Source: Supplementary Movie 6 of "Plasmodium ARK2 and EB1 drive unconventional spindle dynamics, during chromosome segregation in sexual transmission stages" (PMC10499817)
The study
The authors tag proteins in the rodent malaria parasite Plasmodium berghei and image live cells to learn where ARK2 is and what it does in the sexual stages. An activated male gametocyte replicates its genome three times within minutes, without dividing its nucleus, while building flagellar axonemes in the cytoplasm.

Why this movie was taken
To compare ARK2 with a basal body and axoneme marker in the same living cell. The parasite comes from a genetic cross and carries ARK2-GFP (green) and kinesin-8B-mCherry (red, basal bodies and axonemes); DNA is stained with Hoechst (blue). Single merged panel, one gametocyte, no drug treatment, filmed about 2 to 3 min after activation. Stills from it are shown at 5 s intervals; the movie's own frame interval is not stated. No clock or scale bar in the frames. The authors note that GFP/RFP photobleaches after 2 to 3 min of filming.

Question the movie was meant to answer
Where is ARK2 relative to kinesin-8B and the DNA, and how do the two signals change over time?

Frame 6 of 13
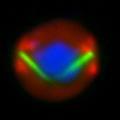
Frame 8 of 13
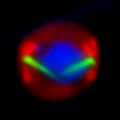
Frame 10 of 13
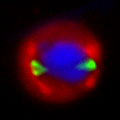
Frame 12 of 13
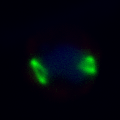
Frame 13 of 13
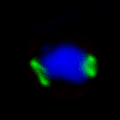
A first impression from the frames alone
One daughter pole stays at the old pole site while the other does nearly all the travelling. Seen: after the ARK2 tip resolves into two foci at frame 10, the focus nearer the small Hoechst spot stays almost where the single first-round tip was at frame 9. The other focus moves steadily along the nuclear margin through frame 13. The kinesin-8B patch near the stationary focus also barely moves, while the patch ahead of the mobile focus had already moved away. At the opposite pole, the two foci part more evenly about the old position. Inference: the two daughter poles may differ, for example an inherited anchored pole and a newly released one, or one may be held by a cortical or organelle tether. The notes describe splitting but not this difference in movement. Caution: this is one projected view, and whole-cell drift or rotation could add to one focus and subtract from the other.

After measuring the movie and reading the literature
One new spindle pole moves, its sister stays
In two dividing male malaria parasite cells that could be measured, one of the two new spindles had one end that hardly shifted around the nucleus while the other end did most of the moving, but a single flat view cannot show whether the two ends really differ or the nucleus is turning.

The decisive tests, three-dimensional tracking and a marker of pole age, cannot be made on these movies, and a correction for nuclear rotation went against a truly stationary pole. What remains is a count: about the nuclear centroid, 2 of 4 second-round spindles, one in each of 2 measurable cells, are strongly lopsided, and 2 of 4 are even.

In Movie 6 each pole of the first spindle splits to begin a second-round spindle. At the left pole, the upper ARK2 focus ends 0.3 px from where it started over frames 10-13 while the lower travels 12.0 px (seen). The nearby kinesin-8B patch stays within about 3-4 px and the far one runs ahead, though red is nearly gone by the end. With nuclear translation removed, the left foci turn -2 to +5 and -33 to -41 degrees and the right foci -10 to -15 and +15 to +20, matching the first reader.

Several measurements oppose that reading. The reference tip was already broad and drifting. In the raw image the right pole is also uneven, 3.4 against 10.4 px. Allowing nuclear rotation of 6-8 degrees moves the 'stationary' focus by 4-8 px against 13-18 px for its sister, and makes the right pole lopsided too. The axis joining the poles turns by about the same amount, 8.1 degrees. Yet no accepted registration makes the left pole even.

Movie 2 is the only testable repeat among five opened. Its bottom spindle is lopsided about the nucleus (about +45 and -2 degrees), its top spindle even (about -35 and +34). The top one looks anchored in the raw image (2.2 against 34.0 px), proof that stillness on screen can mislead. Its rotation could not be corrected, and its split was not filmed.

The best account is ordinary separation on a curved, turning nucleus (about 55%). A hold on one pole or pull on the other through attached basal bodies is possible (about 25%; attachment is published). A pole-age rule is less likely (about 12%), since half the spindles are even. Unequal projected movement is seen; every cause is untested.

The paper's text passages, Fig. 2E-F and Supplementary Figs 2 and 4 show splitting without tracking or comment; Supplementary Fig. 2G shows stills of the Movie 2 spindle. The nearest paper opened, on SAS4, shows basal bodies separating without comparing sisters. The finding is not in print that I found, but rests on two cells in projection.

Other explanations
1. External hold on one pole, or pull on the other, by attached basal bodies/axonemes, cortex or a body at the small Hoechst spot, about 25%. For: one lopsided spindle in each of 2 cells; the nearby kinesin-8B patch stays within about 3-4 px while the far one leads; basal bodies stay attached to nuclear poles (PMC8789139). Against: red nearly gone in frames 12-13; correlation only, one cell with this marker; 2 of 4 spindles even.
2. Intrinsic age difference between sister poles, about 12%. For: same residual asymmetry. Against: a rule for every spindle is contradicted by 2 of 4 even; no age marker; basal bodies reported to form de novo (PMC9098390), though nuclear-pole age is not excluded.
3. Fit, bleaching or splice artefact, about 5%. Foci are separate over four successive frames; display scaling changes in frames 12-13 affect intensity, not peak position.
The remaining few percent is unassigned.

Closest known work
Nearest: PMC9098390 (opened by keyword): live SAS4 tetrads split into doublets and move apart on the cytoplasmic side; same event, but sister displacements are not compared in passages read. PMC8789139 (opened): basal bodies stay attached to intranuclear bodies and are moved round the envelope; fixed cells. PMC6696982 (opened): kinesin-8B foci duplicate and move apart; no unequal movement stated. PMC10719364 (opened): axonemes coil in defined directions, suggested asymmetry/chirality; later stage, not pole motion. PMC8853644 (opened): P. falciparum egress from a single spindle pole; different asymmetry. PMC12092005, PMC12946202 (opened): no match. PMC7669271, PMC8331232 (abstracts only): unequal spindle pole body inheritance in yeasts. Left as new: only the unequal projected movement of sister poles in 2 of 4 second-round spindles.

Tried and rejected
Whole-cell drift alone: outline centre moves about 0.5 px in frames 9-11, about 2 px by frame 13, too little for 12 px. Pure in-plane rotation: predicts opposite y-shifts at the two poles; both midpoints move down. Frame 12 nuclear registration and one 21.7 deg kinesin-8B fit: discarded. Movie 2 rotational registration: unstable (+9 to -10 deg), so only centroid values are used there and rotation is uncorrected. Right-pole frame 10 fit: unresolved. Movie 1 as a repeat: rejected, different event. Movies 5, 7, 12: sisters not trackable. An even opposite pole: holds in the centroid frame, fails in the raw image and with rotation.

